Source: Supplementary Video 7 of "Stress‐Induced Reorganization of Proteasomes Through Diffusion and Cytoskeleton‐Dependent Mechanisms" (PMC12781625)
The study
The authors image fluorescently tagged proteasomes in cultured human cells (mainly HEK293A) and ask how their distribution and motion relate to protein aggregates, the cytoskeleton and membrane potential.

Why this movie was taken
It is a comparison recording for the membrane-potential experiments. The cell expresses eGFP-USP21, an enzyme of the ubiquitin system, and is voltage-clamped with a patch pipette. TIRF illumination mostly excites eGFP close to the coverslip. Colours encode fluorescence intensity (blue low, through green to yellow high). Single panel; the printed label gives the applied potential, -100 mV (blue, hyperpolarizing) or +100 mV (red, depolarizing), normally alternated in 30 s steps. Acquisition was 60 ms per frame; analysed stacks were bleach-corrected and binned to 600 ms, but the movie's own frame interval is not stated. No clock is printed, and the white scale bar's length is not given.

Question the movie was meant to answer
How does the eGFP-USP21 signal near the coverslip behave as the membrane potential is switched?

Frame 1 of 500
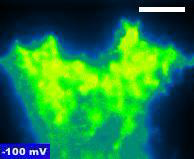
The cell is a cultured human cell, probably HEK293A, clamped at -100 mV, more negative than the roughly -20 to -50 mV at which HEK cells usually rest. It expresses eGFP-USP21, a deubiquitinase that strips ubiquitin from target proteins; in other work USP21 is largely cytoplasmic and can bind microtubules. TIRF reports only the eGFP within a few hundred nanometres of the coverslip, so the signal rises if USP21 accumulates at the basal cortex, but also if the membrane settles closer to the glass.

The experiment switches the pipette potential to ask whether USP21 follows voltage. Almost all of the voltage drops across the thin lipid bilayer, and cytosolic ions screen the field within about a nanometre, so a freely diffusing enzyme should barely feel it. A response would more likely run through calcium entry, the cortex, membrane lipids or adhesion.

At this starting point USP21 is spread unevenly through the cell's footprint: strong, confluent patches fill the spread region and reach into pointed protrusions, while the cell body between and behind them is weaker, with isolated spots. These patches are probably where the basal membrane lies closest to the glass, although local USP21 enrichment would look the same. One frame cannot show any voltage response; it sets the hyperpolarized baseline.

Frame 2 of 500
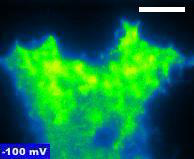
The cell holds its shape and its USP21 pattern at -100 mV, while the eGFP signal falls across nearly the whole footprint. Because the potential has not changed, this drop cannot be a response to a voltage step. The same protrusions, patches and spots remain in place, so USP21 has probably not been redistributed. If frames are about 600 ms apart or less, a cell-wide retreat of the enzyme or membrane from the glass would also be surprisingly fast. Early eGFP bleaching or a change in illumination or video encoding is likelier.

The weak areas at the cell margins and in the cell body dim too, and a rounded, USP21-poor zone now stands out between the spots. It was already weak at the start, so it need not be new; it may be where the basal membrane arches away from the glass or an organelle excludes the enzyme. This dimmer state is probably the safer baseline for judging the first depolarization.

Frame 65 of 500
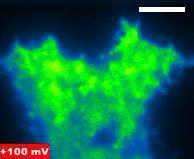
The cell has now been depolarized to +100 mV, and USP21 signal in its cell body has risen slightly, while the spread lobes show no matching gain. The strongest patches faded mainly early on, at -100 mV, and they, the protrusions and the USP21-poor zone keep their positions across the 200 mV step. Across the cell body, including the isolated spot, the early loss reverses: signal rises by about 4% on the display scale and then holds.

The switch falls at frame 51, which fits 30 s steps if frames are 600 ms apart, so the cell has probably been depolarized for about 9 s. The rise begins a few frames before the printed label changes, so either the label is not exact to the frame or the timing is coincidental.

A soluble enzyme diffuses through the TIRF layer within milliseconds and should barely feel a field confined to the bilayer. If voltage is the cause, the basal membrane probably settles slightly toward the glass under the cell body. In other work HEK-293 membranes move only about 1 nm per 100 mV, and pipette fluid exchange can also move a clamped cell (PMC6290013). One switch cannot separate this from slow drift.

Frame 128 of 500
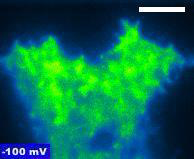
The cell has finished its first depolarizing step and is back at -100 mV, and USP21 signal in its cell body has dropped again. The signal stays raised through the +100 mV step, then falls by about 7% on the display scale within a few frames, around the return near frame 100. It thins around the central spot and along the strip beside the USP21-poor zone, which broadens by roughly a fifth. The fall starts two or three frames before the printed label changes, so label timing may again be slightly off.

The main patches in the lobes hold, so this is not a cell-wide loss of enzyme or of illumination. Rise at +100 mV and fall at -100 mV is what a voltage-linked movement predicts, with the basal membrane lifting slightly under the cell body on hyperpolarization. An organelle displacing cytoplasm is less likely for a change this broad and abrupt.

The cortex in the notch between the two lobes does the opposite after the return: it fills with USP21 and its margin advances. The cell edge is probably spreading or settling there. One full cycle makes a voltage link plausible; another reversal at the next +100 mV step would strengthen it.

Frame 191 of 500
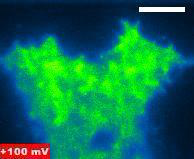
The cell goes through a second depolarization, and USP21 refills the cell body as in the first: signal there rises by about 8% from the preceding -100 mV step while the main patches barely change. Refilling begins slowly near frame 136, still at -100 mV, and then steepens at the switch to +100 mV near frame 150. The gain spreads across most of the cell body, including the central spot, and the USP21-poor zone becomes more compact and rounded.

This repeats the first cycle, so voltage probably drives much of it, most simply through the basal membrane settling toward the glass. The early start shows that a slower recovery adds to it. Growth over several seconds is far slower than membrane charging, so a gradual change in cell shape, cortex or pipette fluid exchange fits better than a direct pull on USP21.

The notch cortex keeps filling at -100 mV, then stops and loses a little at +100 mV, opposite to the cell body. In other work HEK-293 cells thicken at the centre and thin along their edges during depolarization, within milliseconds (PMC6290013); a slower rearrangement of the same kind is one possible reading here. The background outside the cell also brightens, but bleach correction would not raise the cell body selectively.

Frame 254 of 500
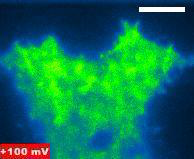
The cell returns to -100 mV near frame 200 and USP21 thins again in the cell body, though less than before. Signal there falls by about 3-4% within several frames of the switch. Around the central spot it stays lower through the step, while the rest of the cell body largely refills before the step ends. This is the third reversal in the direction expected of a voltage effect, now weakening, as if the membrane or cortex were adapting or slow drift were taking over.

The notch between the lobes moves the other way once more: at -100 mV its cortex and much of the upper cell margin gain USP21 signal, after losing a little or standing still at +100 mV. Cell body and margin therefore respond oppositely, which fits a small rocking or reshaping of the basal surface better than USP21 binding or release. A gain in the whole cell would have raised both.

The USP21-poor zone does not broaden as it did in the previous -100 mV step; it shrinks slightly. The third depolarization has just begun, probably only 2-3 s ago, and the central spot is starting to brighten. Main patches hold throughout.

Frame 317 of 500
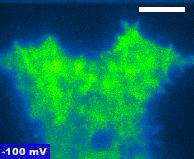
The cell completes a third depolarizing step with only a weak cell-body response. USP21 around the central spot brightens by a few percent just after the switch to +100 mV but fades again within the step. Across the cell body the signal holds while the lobes begin to dim, then falls by about 3% over several frames after the return near frame 300. Unlike in earlier cycles, lobes and cell body now fall together around the return, so voltage and fading are harder to separate.

The clearest local change is at the tip of the taller protrusion, which loses about a tenth of its signal between frames 260 and 290, at +100 mV, and does not recover after the return. The margin probably thins, lifts or retracts there. The upper cell margin also loses signal at +100 mV, opposite to its gain in the preceding -100 mV step. The small patch near the lateral margin weakens before the return, so hyperpolarization did not cause that loss.

A slow dimming of the strongest patches also begins. Bleaching that the correction no longer compensates is likely; loss of enzyme into the pipette is possible. The USP21-poor zone becomes rounder and stays so at -100 mV, so its shape does not follow potential.

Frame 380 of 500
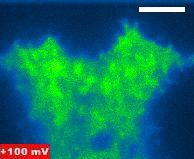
The cell enters its fourth depolarization with at most a faint USP21 response. Cell-body signal stays nearly level across the switch near frame 350 while the lobes keep dimming, so the cell body gains slightly relative to them; the central spot brightens by a percent or two. If frames are 600 ms apart, about 18 s at +100 mV have passed. The direction matches earlier depolarizations, but the size is close to the background fading, so it adds little by itself.

The cortex between the two spread lobes loses about 6%, mostly after the switch, leaving the central patches more separate. It also lost signal in the second and third depolarizations and gained at -100 mV, so a small voltage-linked lift of the margin is possible. The band just behind the central patches weakens too, but it has been fading since long before this step, so depolarization did not start that change. The basal membrane may be lifting slowly there, or organelles may be displacing cytoplasm.

The tip of the taller protrusion continues its loss. The USP21-poor zone is a little slanted at +100 mV, as it was earlier at -100 mV, so its shape still does not track potential.

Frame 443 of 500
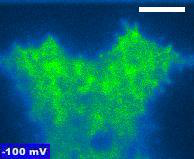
The cell completes its fourth depolarization and spends most of another step at -100 mV, and the main change is a cell-wide loss of USP21 signal. Lobes, central patches, strip and cell body dim together by about 7-8%, fastest from roughly frame 380 to 410. The decline starts about 10 s or more before the switch near frame 400, so hyperpolarization did not start it. No separate drop marks the cell body this time, unlike the earlier returns to -100 mV.

A decline shared by lobes and cell body points to bleaching, a slight focus change, or soluble eGFP-USP21 washing into the pipette if the recording is whole-cell. The area outside the cell does not dim with it, so this is not simply a darker display. Patches and protrusions stay in place, so the enzyme is not visibly relocating.

The strip running from the spread lobe into the cell body narrows and weakens slightly more than the rest, perhaps through local membrane lift. The USP21-poor zone wavers but stays in place, consistent with an organelle or membrane arch that keeps the enzyme away from the glass.

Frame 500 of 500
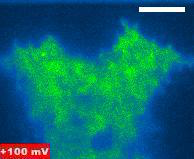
The cell ends the recording after nearly a full fifth step at +100 mV, about 30 s if frames are 600 ms apart, without a distinct USP21 response at the switch near frame 450. The cell body hardly dims while the lobes fade a little, a faint echo of the early depolarizations that is hard to tell from bleaching.

Late in the step, around frame 481, both spread lobes and the central patches drop by about 4% within a few frames, while the cell body changes less. It comes some 18 s after the switch, so it is not an immediate response to depolarization. The lobes may lift slightly from the glass, or the focus may shift; nothing here separates these. The tip of the taller protrusion loses signal at the same time. No later switch tests whether this reverses.

Across the five depolarizations, the patch pattern never relocates, as expected for an enzyme outside the bilayer's field. The early cycles do show a cell-body signal that rises at +100 mV and falls at -100 mV, and this fades with repetition. A movement of the basal membrane explains it more simply than USP21 sensing voltage, so membrane-glass distance needs controlling when other tagged proteins are compared.

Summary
USP21 is a deubiquitinase, largely cytoplasmic in other work and able to associate with microtubules and centrosomes (PMC5117204). TIRF reports the eGFP-tagged enzyme near the coverslip, so the signal depends on both USP21 concentration and basal membrane-glass distance. The clamp sets the voltage across the plasma membrane, but ions screen the cytosol, so a soluble enzyme should feel little direct force.

The cell starts at -100 mV with strong USP21 patches in its spread lobes and protrusions and weaker signal in the cell body. Its brightest signal falls early, before any voltage change. Switches every 50 frames fit 30 s steps if frames are 600 ms apart, giving about 300 s and five depolarizations. The patches keep their positions throughout. In the first two cycles the cell-body signal rises at +100 mV and falls at -100 mV; later this becomes faint. The notch between the lobes fills with USP21 between about frames 100 and 250, mostly at -100 mV. From about frame 260 the whole cell dims, by roughly a fifth at the end, while the area outside it brightens, as imperfect bleach correction would produce.

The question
The eGFP-USP21 pattern does not relocate as the potential switches, but it is not wholly unresponsive. On the display scale, cell-body signal changes by about +4% near frame 50, -7% near frame 100, +8% from the first return step to the second depolarization, and -3 to -4% near frame 200, with little matching change in the lobes. The largest jumps in the cell-body-to-lobe ratio fall within about 10 frames of switches, in the expected direction. The third cycle is weak and the last switches are unclear.

The movie answers the question partly: a voltage link is likely early on (moderate confidence), but its cause is not shown. The first rise and first fall begin two to four frames before the printed label changes, and the second rise is preceded by slow recovery, so labels may not be frame-exact and drift contributes. Bleach correction could hide uniform changes, and this is one cell.

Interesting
Cell body and upper margin often change in opposite directions, the margin gaining mainly at -100 mV. In other work HEK-293 cells thicken at the centre and thin at the edges on depolarization within milliseconds, by a few nanometres, and pipette fluid exchange may also move clamped cells (PMC6290013). A slower reshaping of the basal surface could explain the pattern here (low to moderate confidence). A membrane marker or soluble red protein imaged alongside would test it.

In another voltage-clamped recording of the study (Supplementary Video 6), signal near the glass builds at -100 mV and falls at +100 mV through all five cycles. The cell-body response here has the opposite direction and fades, so the two are not simply the same artefact, but membrane movement could contribute to both.

Most USP21 patches stay in place for about 300 s, though a soluble enzyme should mix in seconds. They probably mark close membrane-glass contact (moderate confidence); a bound pool, perhaps on microtubules, is possible. FRAP would help separate these.

The USP21-poor zone is faint at frame 1, clear from frame 2 and still present at frame 500. An organelle or membrane arch may exclude the enzyme (moderate confidence that it is real, low on its identity). Organelle markers and variable-angle TIRF could test this.

The taller protrusion's tip loses USP21 mainly during the third depolarization and slowly afterwards. The edge may be thinning or retracting (low confidence). Membrane imaging would show which; unpatched cells and perforated-patch recordings would test whether the cell-wide fade is bleaching or loss of enzyme into the pipette.

